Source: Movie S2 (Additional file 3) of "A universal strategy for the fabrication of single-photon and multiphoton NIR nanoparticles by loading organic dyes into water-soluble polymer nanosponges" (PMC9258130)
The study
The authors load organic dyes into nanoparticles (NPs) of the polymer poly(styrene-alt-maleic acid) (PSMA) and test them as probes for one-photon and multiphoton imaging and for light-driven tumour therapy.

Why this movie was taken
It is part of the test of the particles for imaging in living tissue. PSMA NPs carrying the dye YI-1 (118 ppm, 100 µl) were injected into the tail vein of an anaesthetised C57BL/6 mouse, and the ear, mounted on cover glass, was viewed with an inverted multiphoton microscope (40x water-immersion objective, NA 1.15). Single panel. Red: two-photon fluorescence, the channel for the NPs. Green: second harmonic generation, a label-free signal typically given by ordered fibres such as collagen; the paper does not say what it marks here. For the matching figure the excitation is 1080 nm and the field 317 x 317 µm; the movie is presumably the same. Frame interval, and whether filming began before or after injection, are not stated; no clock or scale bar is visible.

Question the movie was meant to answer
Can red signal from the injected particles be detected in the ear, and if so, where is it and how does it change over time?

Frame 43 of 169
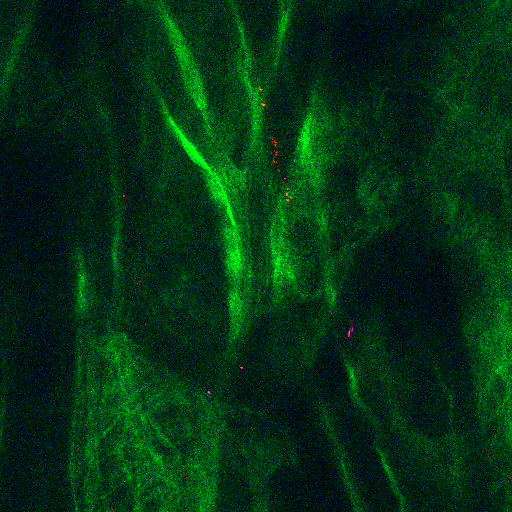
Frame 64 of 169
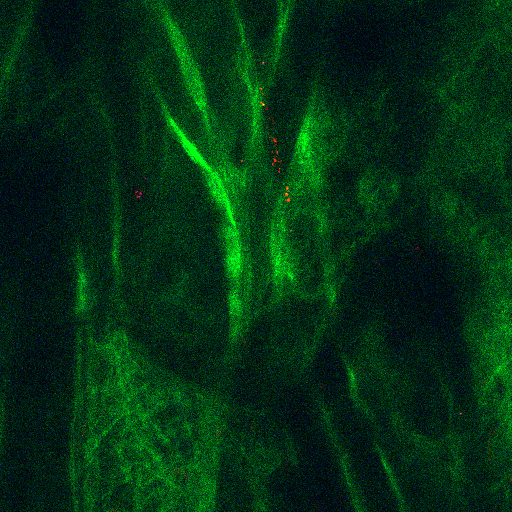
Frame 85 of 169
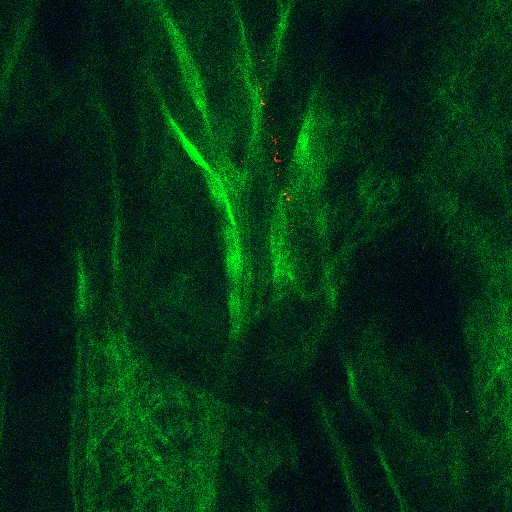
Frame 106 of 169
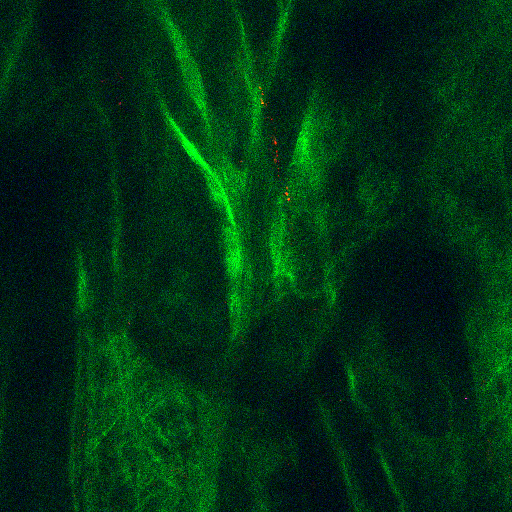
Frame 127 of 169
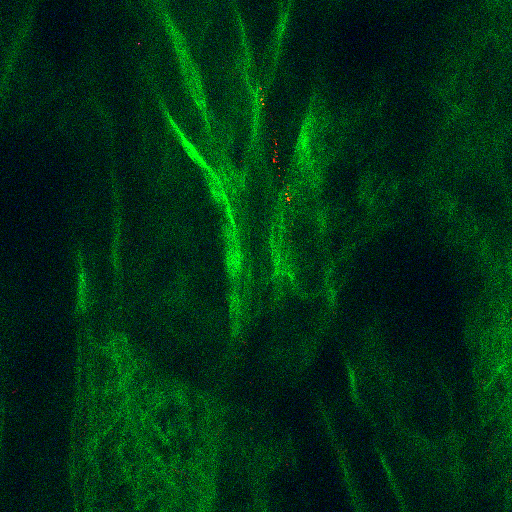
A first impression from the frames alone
Arriving objects carry signal in an undescribed third channel that the fixed file lacks. Seen: many newcomers, clearly those of frames 39, 43, 58 and 111, combine particle-channel signal with signal outside the two described channels. The file does not at similar brightness. Inference: two emitters are present. The extra signal could be broad dye emission, higher-order excitation, or harmonic signal from a dense clump with strong refractive-index contrast. It could serve as an internal signature that separates injected material from tissue autofluorescence without an uninjected control.

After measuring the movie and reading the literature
Most injected clumps show a colour tissue lacks
In one mouse-ear movie, 122 of 140 bright objects sweeping through after particles were injected also lit up an extra, undescribed detector channel, while none of 24 fixed red specks did so clearly, so the older specks and most newcomers are different material; what makes the extra light is untested.

What is untested comes first. No filter bands, raw channels, particle-drop spectrum on this microscope or uninjected ear are available, and the one other movie does not repeat the finding. So the cause of the extra light is open.

The biological problem is that red specks, above all a file between collagen strands, are present from frame 1, before the burst of moving objects. Are they particles? The first reader saw that newcomers carry a third colour. In this movie that holds for 122 of 140 moving detections from frame 23 on, while 0 of 24 fixed sites rise clearly above their surroundings. It does not hold for all: 18 of 140 movers have little or no blue, one of them large.

The channel is a real detector. It has independent noise and shows blocky tissue cells, already there before frame 23, that red and green barely show. Brightness does not explain the contrast. At local red of 160-200, below clipping, fixed puncta have a blue excess of 0.6 and movers 70; 82-100% of nearly unsaturated movers exceed the 99th percentile of fixed detections. This was the stated refutation test, and the finding survives it.

Movers follow a vessel whose lumen red rises and falls after frame 23 while background tissue stays flat. That makes injected material the likely source. But only three moving detections precede frame 23, so native blood objects are weakly sampled. That the file is autofluorescence is the simplest inference, not a result.

'Two emitters' within newcomers is not shown. The paper's spectrum of PSMA-YI-1 at 1080 nm has two bands, near 600 and 800 nm, so one dye could feed two detectors. Against that, the ratio varies beyond blue noise and blue is more compact than red in 38 of 45 objects, which leans towards third-order light, with the caveat that weak signal also looks small. I hold these two about equal.

With the dye 242, 37 of 602 movers and 26 of 1178 fixed detections pass a low blue threshold, many of those movers being red-saturated; its blue is clipped to zero in 98% of pixels, so this is a weak negative.

The paper mentions no third channel, yet Fig. 4g prints the arrowed object pink beside orange-red puncta. Nearest is PMC7511574, dye particles with third harmonic in ear vessels. What remains new is small and practical: in this recording, channel ratio argues against counting the fixed puncta as particles.

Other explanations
1. Saturation, brightness or colour-rendering artefact: <3%. Refuted by matched unsaturated bins and by a blue plane with its own noise and anatomy.
2. Third-order light (three-photon emission or third harmonic from dense clumps) in a short-wavelength detector: ~38%. For: blue more compact than red in 38 of 45; blue rises slightly faster than red (log slope 1.2 over red 100-217); blocky blue-only cells that could be lipid-rich (identity inferred). Against: slope far from the 1.5 expected of third against second order if display were linear with no offset (it is not known to be); no short-wavelength band in the plotted Fig. 3e; third harmonic at 360 nm is poorly passed by usual optics (general knowledge).
3. Broad emission from very dense or heated clumps: ~17%. For: in the other movie blue tracks green in saturated cores (rho 0.53). Against: dim movers here have blue too.
4. Blood-cell or platelet autofluorescence alone: ~8%. Against: onset at frame 23 fits a bolus. Only 3 movers precede it, so this is weakly tested.
5. File is earlier-deposited particles with altered spectrum: ~7%. Against: present from frame 1, blue ~0 before and after frame 23.
(1-4 are about the blue; 5 is about the file.)

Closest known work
Nearest: PMC7511574 (opened): polystyrene-PEG dye NPs in mouse ear vessels, three-photon emission with sharp third harmonic in the same spectrum; but one in vivo band and no comparison with fixed tissue puncta. PMC9258130 (source, opened): same experiment, two YI-1 bands, pink object in Fig. 4g; no link drawn. PMC9416932 (opened): dye nanoemulsions give two-photon fluorescence plus SHG in cells, not in circulation. PMC7338838 (opened): two detection bands chosen to separate autofluorescent samples, no nanoparticles. PMC9619110 (opened): autofluorescent phagocytes in mouse skin, a candidate only for the file. Left as new: a per-object channel contrast between movers and fixed puncta in this one PSMA-YI-1 movie.

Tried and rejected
Brightness/saturation (rejected). Colour bleed by codec or display (rejected). Ratio depends on size or time: no (rho 0.01, -0.01); on peak brightness: weakly yes (rho 0.24, p 0.02); on green: weakly yes (rho 0.27, p 0.008). Diffuse blue in the lumen: none, although lumen red rises, which goes against single dispersed particles being visibly blue, but the limit is loose. Two clean classes of mover: not seen, B/R is broad. Blue of tissue cells rising with injection: an apparent rise in a check used a mask from the whole movie; with a mask from half of the pre-23 frames, held-out pre-23 2.06+-0.15, frames 23-60 2.08+-0.09, later 1.53+-0.05, so no rise. The same cells do show a small red excess of 0.11, so 'blue-only' is approximate. First cell mask in a check was empty and was redone.

